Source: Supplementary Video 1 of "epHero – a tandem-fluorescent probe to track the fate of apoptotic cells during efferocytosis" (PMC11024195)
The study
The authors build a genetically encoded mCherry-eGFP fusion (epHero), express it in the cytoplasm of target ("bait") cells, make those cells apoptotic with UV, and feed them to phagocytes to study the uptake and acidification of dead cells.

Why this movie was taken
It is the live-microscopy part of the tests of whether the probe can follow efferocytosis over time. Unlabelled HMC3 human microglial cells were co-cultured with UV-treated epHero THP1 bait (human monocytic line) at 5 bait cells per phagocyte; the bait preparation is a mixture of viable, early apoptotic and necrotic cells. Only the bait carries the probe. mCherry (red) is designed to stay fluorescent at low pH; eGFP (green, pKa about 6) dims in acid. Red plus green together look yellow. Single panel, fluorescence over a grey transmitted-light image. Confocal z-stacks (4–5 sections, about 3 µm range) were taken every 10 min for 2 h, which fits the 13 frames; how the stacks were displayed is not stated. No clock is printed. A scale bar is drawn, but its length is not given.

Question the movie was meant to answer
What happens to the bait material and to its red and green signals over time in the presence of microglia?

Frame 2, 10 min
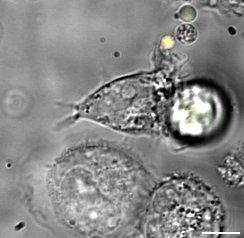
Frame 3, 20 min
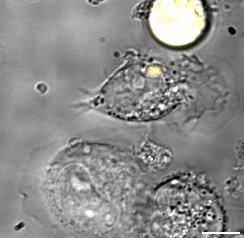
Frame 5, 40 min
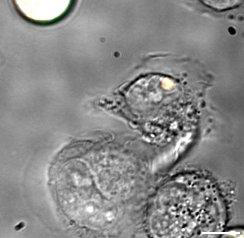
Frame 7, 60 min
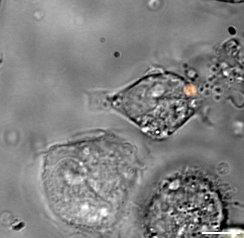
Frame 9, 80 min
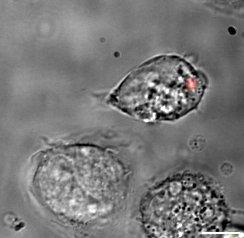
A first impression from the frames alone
Long lag, then steep eGFP loss: the probe may report breach of the corpse's own membrane rather than the start of phagosome acidification. Frames: after apparent entry (by 20 min) the fragment stays double-labelled to 40 min, slips slightly at 50, falls clearly at 60 and 70, and is almost mCherry-only at 80 min. Established: epHero sits in the bait cytoplasm, so a swallowed fragment still wrapped in its own plasma membrane separates the probe from the phagosome lumen. Inference: the lumen could acidify early while eGFP stays bright until that membrane becomes leaky to protons or breaks. The lag would then be a corpse-opening clock. Slow pumping, late sealing or saturation of the early eGFP signal could also give a lag.

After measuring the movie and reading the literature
Swallowed corpse fragment loses its green glow late
In the one fragment that could be followed, a piece of dying cell swallowed by a microglial cell kept its acid-sensitive green signal for about 20–30 minutes and then lost it over the next 30–40 minutes; whether the delay is late acidification or a shielding corpse membrane was not tested.

What would decide the reader's interpretation cannot be run here: lumen pH, corpse-membrane integrity and an acidification block in the same phagosome were not recorded. What follows rests on 1 fragment in 1 movie; the paper has no other.

A microglial cell takes up a small epHero fragment. At 10 min it sits in a ruffle; from 20 min it lies inside the cell outline. Many of its pixels are clipped at 20–40 min, so I used unclipped ones: green/red is 0.70, 0.73 and 0.62 at 20, 30 and 40 min, against 0.63 for a free fragment outside, then 0.57, 0.40, 0.17 and 0.03 at 50–80 min. The lag and later fall are therefore seen. Clipping as simulated does not create them, though it could hide a small early decline, and a stricter pixel cutoff suggests the fall may begin by 40 min.

Some measurements cut against a clean account. Red varies from 5385 to 9834. Green partly returns in the single last frame, to 0.24. The near-zero floor is below the roughly 0.53 that the paper's calibration leaves at pH 4.5, so the steepness probably owes something to display scaling. Fig. 4A labels consecutive movie frames 10 and 30 min, and 70 and 90 min, so the lag is about 20–30 min by the movie clock and longer by the figure's.

That the corpse's own membrane shields the probe is reasonable but untested. The fall is spread over three to four frames and fits a graded pH decline with onset around 30–45 min; no size jump or spill appears. Neither excludes a slow leak. Drug blocks of the ratio change fit both models.

A plain maturation delay is enough. The nearest paper I opened, CharON, has a corpse-borne pH reporter and describes an initial lag after uptake. Phagosomes with apoptotic-type cargo acidified late by LysoTracker in smooth muscle cells, although that paper cites an opposite result. Corpse membranes do open as a separate step in worm phagolysosomes, and live engulfed cells or bacilli can hold a stable internal pH; these support shielding only by analogy.

Verdict: observation confirmed for this fragment, already displayed without measurement in Fig. 4A; cause undecided. What remains new is only the hypothesis, testable with a surface pH dye and a corpse-integrity marker in the same phagosome.

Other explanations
1) Corpse membrane shields the probe and its opening sets the drop (first reader): about 15%, 0 direct tests. For: the probe is cytosolic, and a large Annexin V+ DAPI- (membrane-intact) share is present in UV-treated bait (graph); by analogy, worm polar-body membranes open after phagosome-lysosome fusion and live M. tuberculosis holds its own pH in acidic compartments. Against: graded fall over 3–4 frames and no size jump or red spill; but slow proton leak, 10-min sampling and a tight phagosome could hide either, so this is weak. 2) Late sealing of the cup, so the true lag is shorter: about 15%; entry is judged only from position within an outline. 3) Clipping or display scaling creates the lag: about 7% as sole cause; unclipped pixels keep it, but scaling before merging is unknown. 4) Bleaching or focus change: about 3%; red persists, and 1 bait object at the lower right edge is still green/red 0.89 at 90 min, but it is cut by the frame edge and is no matched control. 5) Grey-image contrast loss as structural opening: rejected; the free fragment at 0 min has grey 130, like 134–136 at 60–70 min.

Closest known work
Nearest: PMC7612538 (CharON; opened at passages): pH reporter inside apoptotic cells; acid signal rises only 'after an initial lag'; uptake 5–7 min, maximal acidification about 25 min. Same: corpse-borne probe, lag after uptake. Different: fly macrophages; corpse-membrane barrier not raised in passages read. PMC7822940 (keima in entosis; opened in part): protein pH sensor in the engulfed cell, stable with live inner cells and declining with death; live engulfed cells over hours, and the signal is read as vacuolar pH. PMC3485219 (opened in large part): phagosomes with aged red cells (apoptotic model) acidify later than IgG targets by LysoTracker in smooth muscle cells; it cites an opposite result by Erwig and colleagues (not opened). PMC11581207 (opened at passages): corpse membrane breakdown inside worm phagolysosomes timed by histone dispersal; no pH readout in passages read. PMC9040869 (opened at passages): M. tuberculosis internal pH held independently of the host compartment; living bacterium. PMC2699028 (opened at passages): bead acidification follows internalisation, with a short lag and no inner membrane. PMC9184625 (opened at passages): dye-labelled corpses, no shielding test seen. Left as new: only the untested idea that the lag of a cytosolic probe in an apoptotic corpse clocks corpse opening; 10 searches of open PMC titles and abstracts found no direct test.

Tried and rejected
Clipping as cause of the plateau: unclipped pixels and one simulated clip model keep the lag, but a hidden decline up to about 0.09 is possible. Core versus rim loss as inward proton entry: core exceeds rim in 9 of 9 frames with green left, including the free fragment, so it is an edge or blur effect. Rupture sign from size: diameter 14.6, 15.6, 15.0, 15.6 px at 50, 60, 70, 80 min, no jump. Grey-contrast loss as opening: confounded by focus and surroundings. Fig. 3A's incomplete eGFP loss as proof of shielding: kit probably ionophore-based. Linear pH fall from entry: fits worse than onset near 40 min, on one trace with an uncertain clock. A search for acidification in a zebrafish microglia paper, PMC9674339, found no match for the words used.

